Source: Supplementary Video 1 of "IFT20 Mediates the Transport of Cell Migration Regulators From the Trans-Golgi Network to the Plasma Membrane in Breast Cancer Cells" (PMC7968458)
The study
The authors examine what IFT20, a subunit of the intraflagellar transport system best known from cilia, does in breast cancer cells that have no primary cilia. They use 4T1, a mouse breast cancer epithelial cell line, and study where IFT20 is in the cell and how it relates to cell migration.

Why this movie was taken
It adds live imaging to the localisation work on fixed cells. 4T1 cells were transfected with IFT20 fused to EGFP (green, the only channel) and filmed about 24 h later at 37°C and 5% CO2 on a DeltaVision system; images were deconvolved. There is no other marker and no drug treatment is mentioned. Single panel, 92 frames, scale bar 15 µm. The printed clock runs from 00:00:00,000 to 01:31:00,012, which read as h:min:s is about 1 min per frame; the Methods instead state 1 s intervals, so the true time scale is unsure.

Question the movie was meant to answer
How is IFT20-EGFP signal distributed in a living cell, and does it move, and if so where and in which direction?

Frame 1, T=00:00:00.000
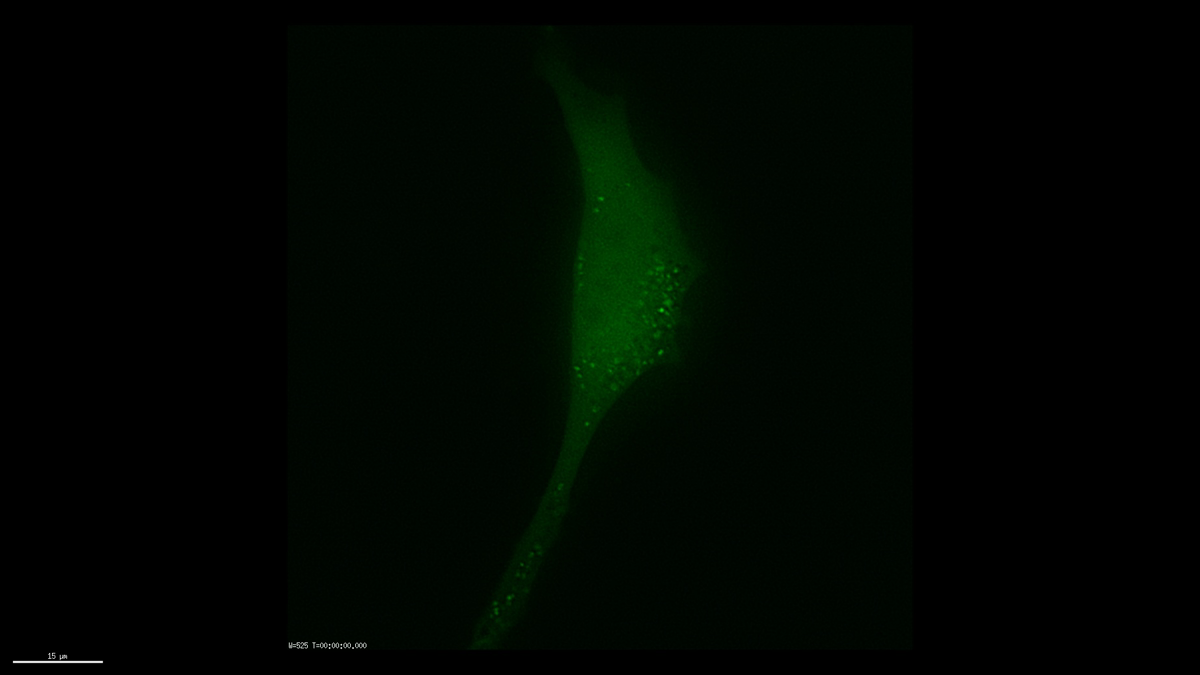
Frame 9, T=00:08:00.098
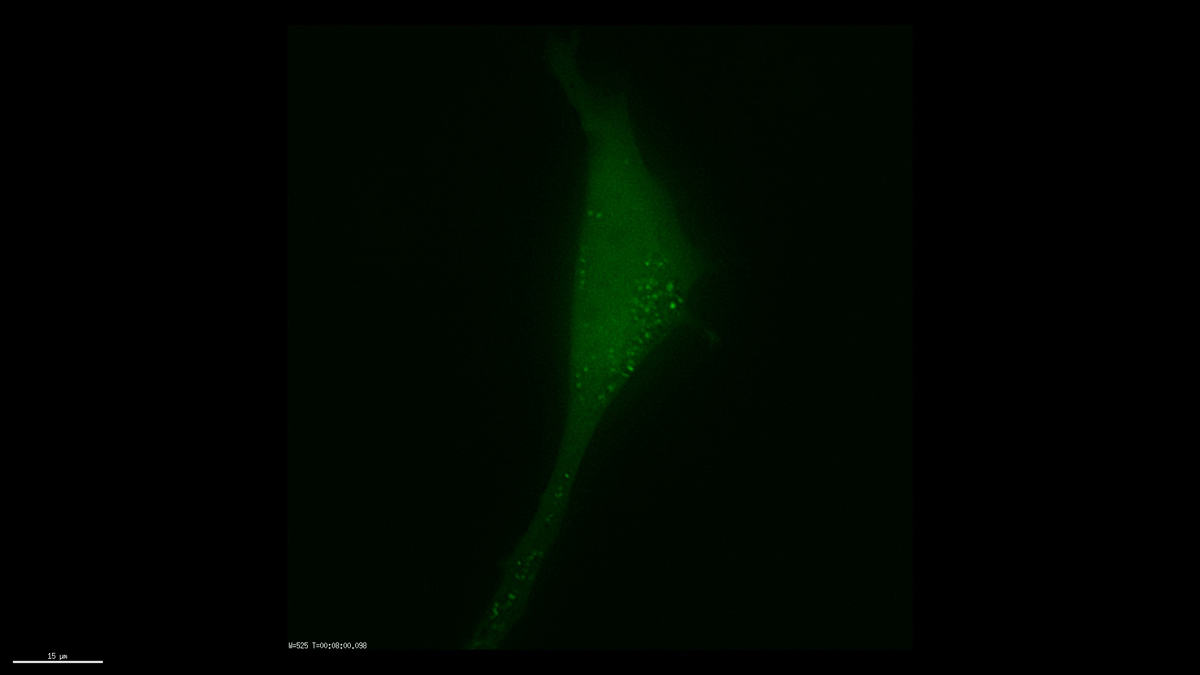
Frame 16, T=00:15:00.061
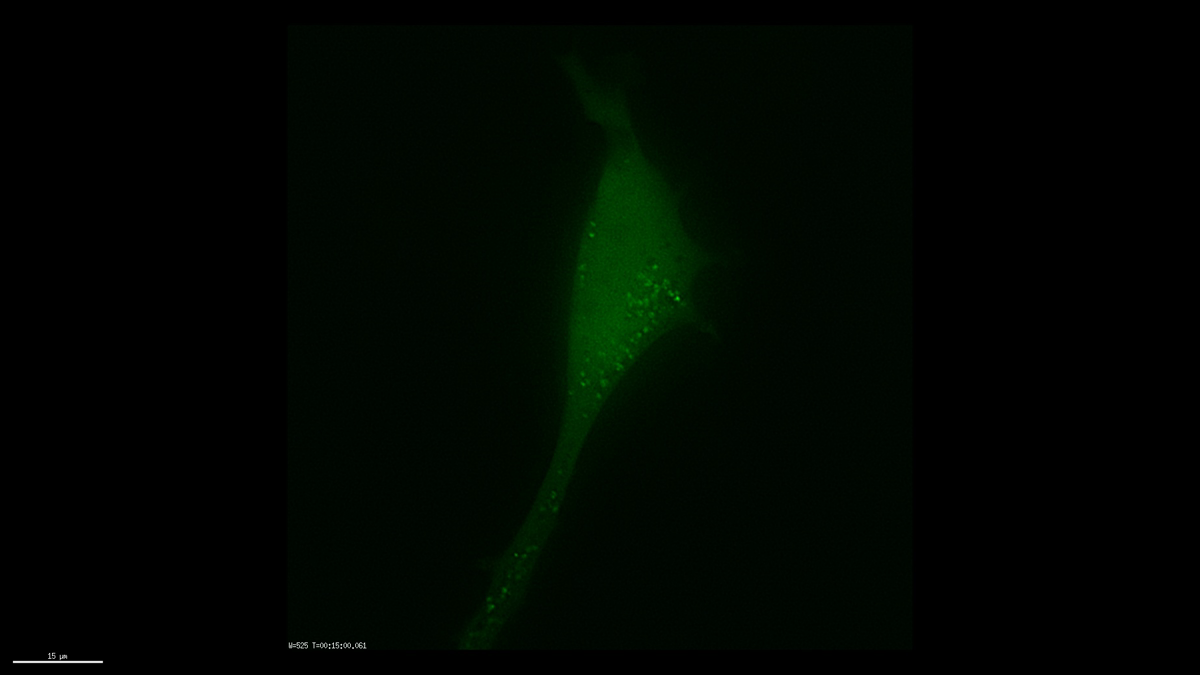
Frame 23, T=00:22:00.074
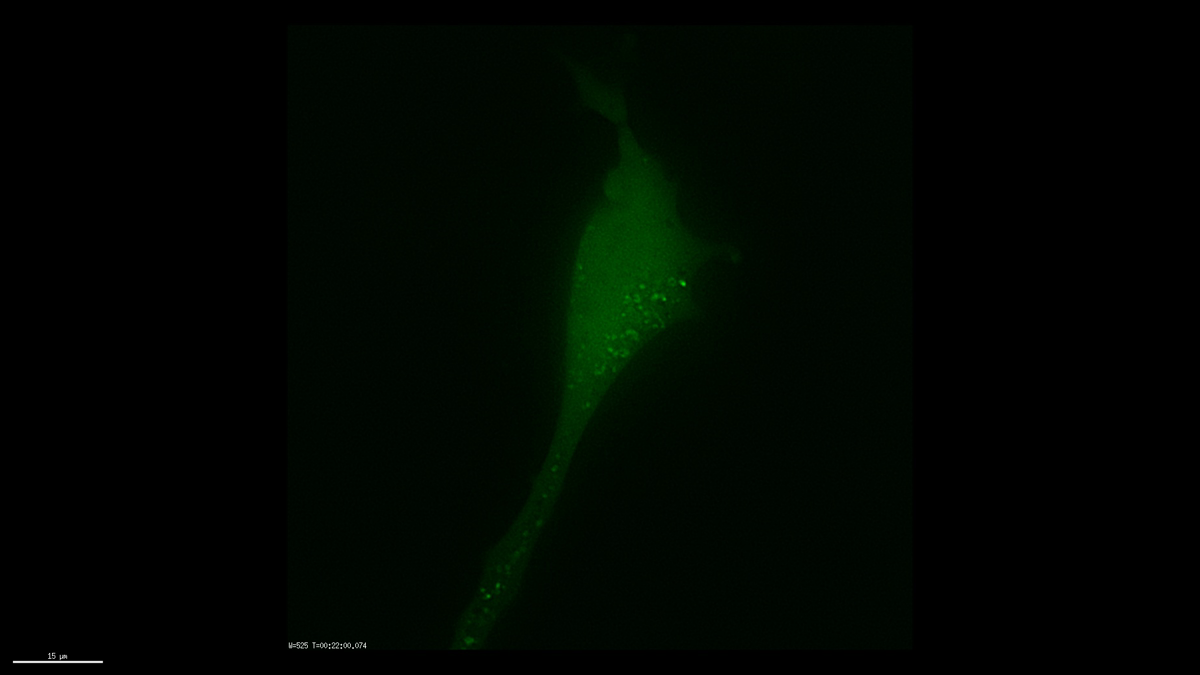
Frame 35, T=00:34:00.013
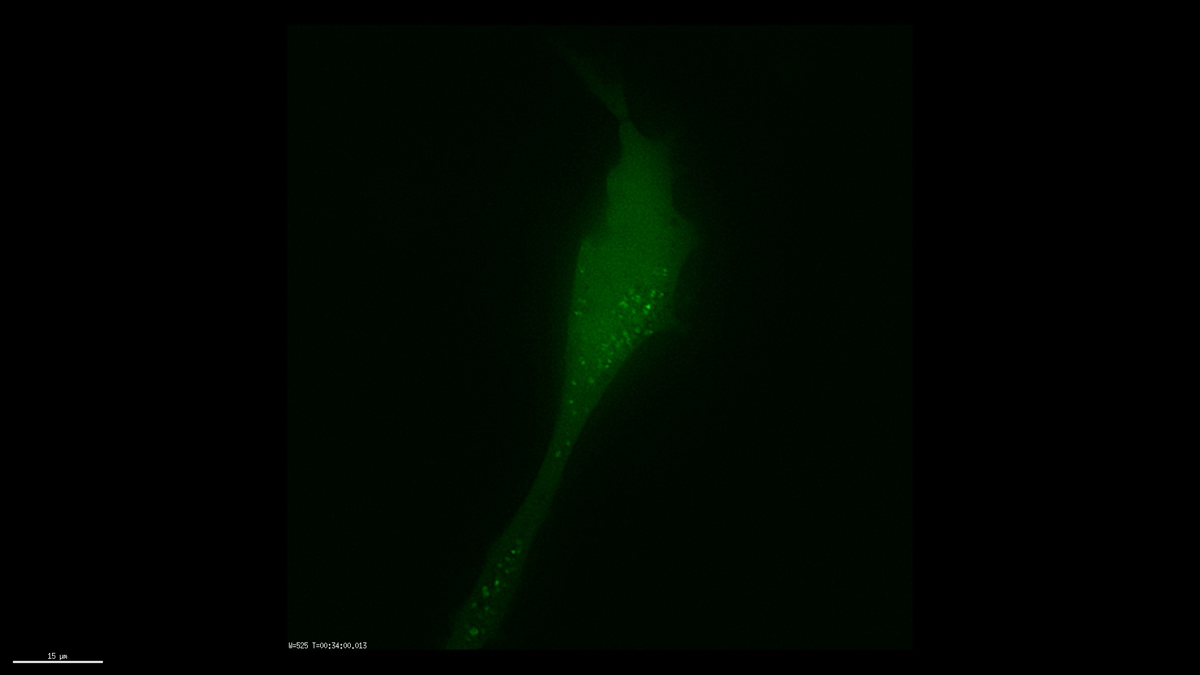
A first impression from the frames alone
IFT20 puncta pass each other in opposite directions and empty the middle shaft without a cilium. Seen (in the frame-by-frame notes; the sheets sample it sparsely): one bright punctum goes about 10 µm tipward with reversals, while a paired and a fainter punctum go about 7 to 8 µm toward the body in the same narrow shaft, whose outline hardly changes. The middle shaft is then nearly free of puncta by about frame 30. Known: cargo bearing kinesin and dynein can run, pause and reverse on microtubules. Inference: one bulk flow cannot easily give passing in opposite directions, so IFT20 carriers probably use opposing motors outside any cilium. What sorts individual carriers to one end or the other is not explained by the background. Identity across one-minute gaps is the main weakness.

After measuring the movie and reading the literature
IFT20 spots pass both ways in a process
In one breast cancer cell, during one episode, a bright IFT20 spot moved outward along a thin cell process while one faint spot, and probably a second double spot, moved inward past it, although the paper describes only outward traffic in this movie.

No test of mechanism is possible here: the movie has no microtubule or motor marker, no inhibitor, one cell and no companion movie. What can be judged is whether IFT20 spots move in opposite directions in the process.

They do, in one episode. Between frames 10 and 30 one bright spot moves about 10 µm tipward with a reversal, a doublet about 8.4 µm bodyward and a faint spot about 8.5 µm bodyward. The strongest part is the passing of the outward spot and the faint spot, which all four of four linkers return and which occurs with the two 2.2 µm apart across the shaft. The passing of the bright spot and the doublet is less sure: two of four linkers give it, those that use contrast and lateral position; position alone gives a bounce, and so does the loosest cost weighting. I favour passing because contrast and side of the shaft are kept.

The process itself slides: a distal spot drifts 3.3 µm bodyward. Subtracting it leaves about 13.6 µm outward against 5.1 µm inward. One bulk flow therefore does not explain both. A count of long tracks, however, is no greater than after shuffling the frames, so the evidence rests on these few continuous tracks, not on statistics. The central 8 µm is free of spots in frames 26-73 and refills. A handful of spots leaving suffices; no sorting rule is implied.

The motor reading is inferred. Secretory carriers that run both ways by kinesin and dynein are well known (PMC7710357), IFT20 has been tied to dynein-dependent retrograde traffic (PMC9603483), and the source paper finds IFT20 with both Rab8a and Rab9 in fixed cells.

The source paper reports this movie as anterograde transport only. Figure 4H appears to be the movie mirrored, and Figure 4I traces the same bright spot with its reversal but not the inward spots. Figures 5, 7 and 8 and Supplementary Figures 4 and 5 show no live tracks. The paper's 1 s time base conflicts with the printed 1 min clock; cell reshaping and a 6.8 µm step of the traced spot between two frames fit 1 min better. If so, plotted speeds are about sixtyfold too high. This is inference.

What is left as new is narrow: two inward spots passing an outward one in one cell, undescribed in the paper but ordinary in kind. Fast imaging of many cells with a microtubule label and nocodazole would decide the mechanism.

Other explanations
1. Bright and doublet bounce or exchange identity. For: 2 of 4 linkers, and the loosest cost weighting. Against: contrast would change 33 to 19 and 16 to 30 in one interval, and lateral sides would exchange. About 25% for this pair. It does not remove the passing of the outward spot and the faint spot (4 of 4).
2. Bulk flow or sliding of the process. For: distal drift of -3.3 µm. Against: the outward spot moves against it and the doublet exceeds it. About 5% as the whole cause; it certainly contributes.
3. Different spots entering focus between frames. Against: continuous tracks with steps mostly under 2 µm. About 5-10%; not excluded at this sampling.
4. Undirected wandering of a few spots. For: three objects only; shuffled-order count test not passed; the gap is a handful of spots leaving and later refills. About 15%.
5. Fusion-protein aggregates or lysosomes instead of transport carriers: identity of these particular puncta is untested.

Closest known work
Nearest: PMC7968458 (source, opened): the same movie and the same bright outward spot, reversal included. Left as new: two inward spots and their passing of it, in one cell, not described.
PMC7710357 (opened, passages): Rab6 secretory vesicles move both ways and reverse with KIF5B/KIF13B and dynein. Same behaviour, many vesicles, fast imaging; not IFT20.
PMC9603483 (opened, passages; review): IFT20 binds dynein and promotes retrograde CI-MPR transport in T cells. Same protein and direction; no live passing in a process in the passages read.
PMC5428335 (opened, passages): IFT20 in tumour cells without cilia promotes anterograde, not COPI retrograde, Golgi transport; no live IFT20 puncta tracking found.
PMC2602600 and PMC5123056 (opened, passages): Golgi anchoring and release of IFT20; no opposed live movement found.
PMC12089405 and PMC8019791: search results only, not opened.

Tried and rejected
- First crop missed the cell.
- Low-threshold detection gave about 15 mostly false spots per frame in the shaft; counts use contrast >8.
- Memoryless tracking gave a swap of bright and doublet; four linkers were then compared: 2 of 4 give bright/doublet passing, 4 of 4 give outward/faint passing.
- Shuffled-order null: did not separate real from shuffled by number of long tracks.
- First version of that script returned no output; rerun as a check.
- Distal cross-correlation unreliable after frame 19; replaced by one reference spot.
- Edge displacement per frame includes segmentation noise and was not used for time scale.
- The gap as evidence for sorting: rejected, too few spots and it refills.

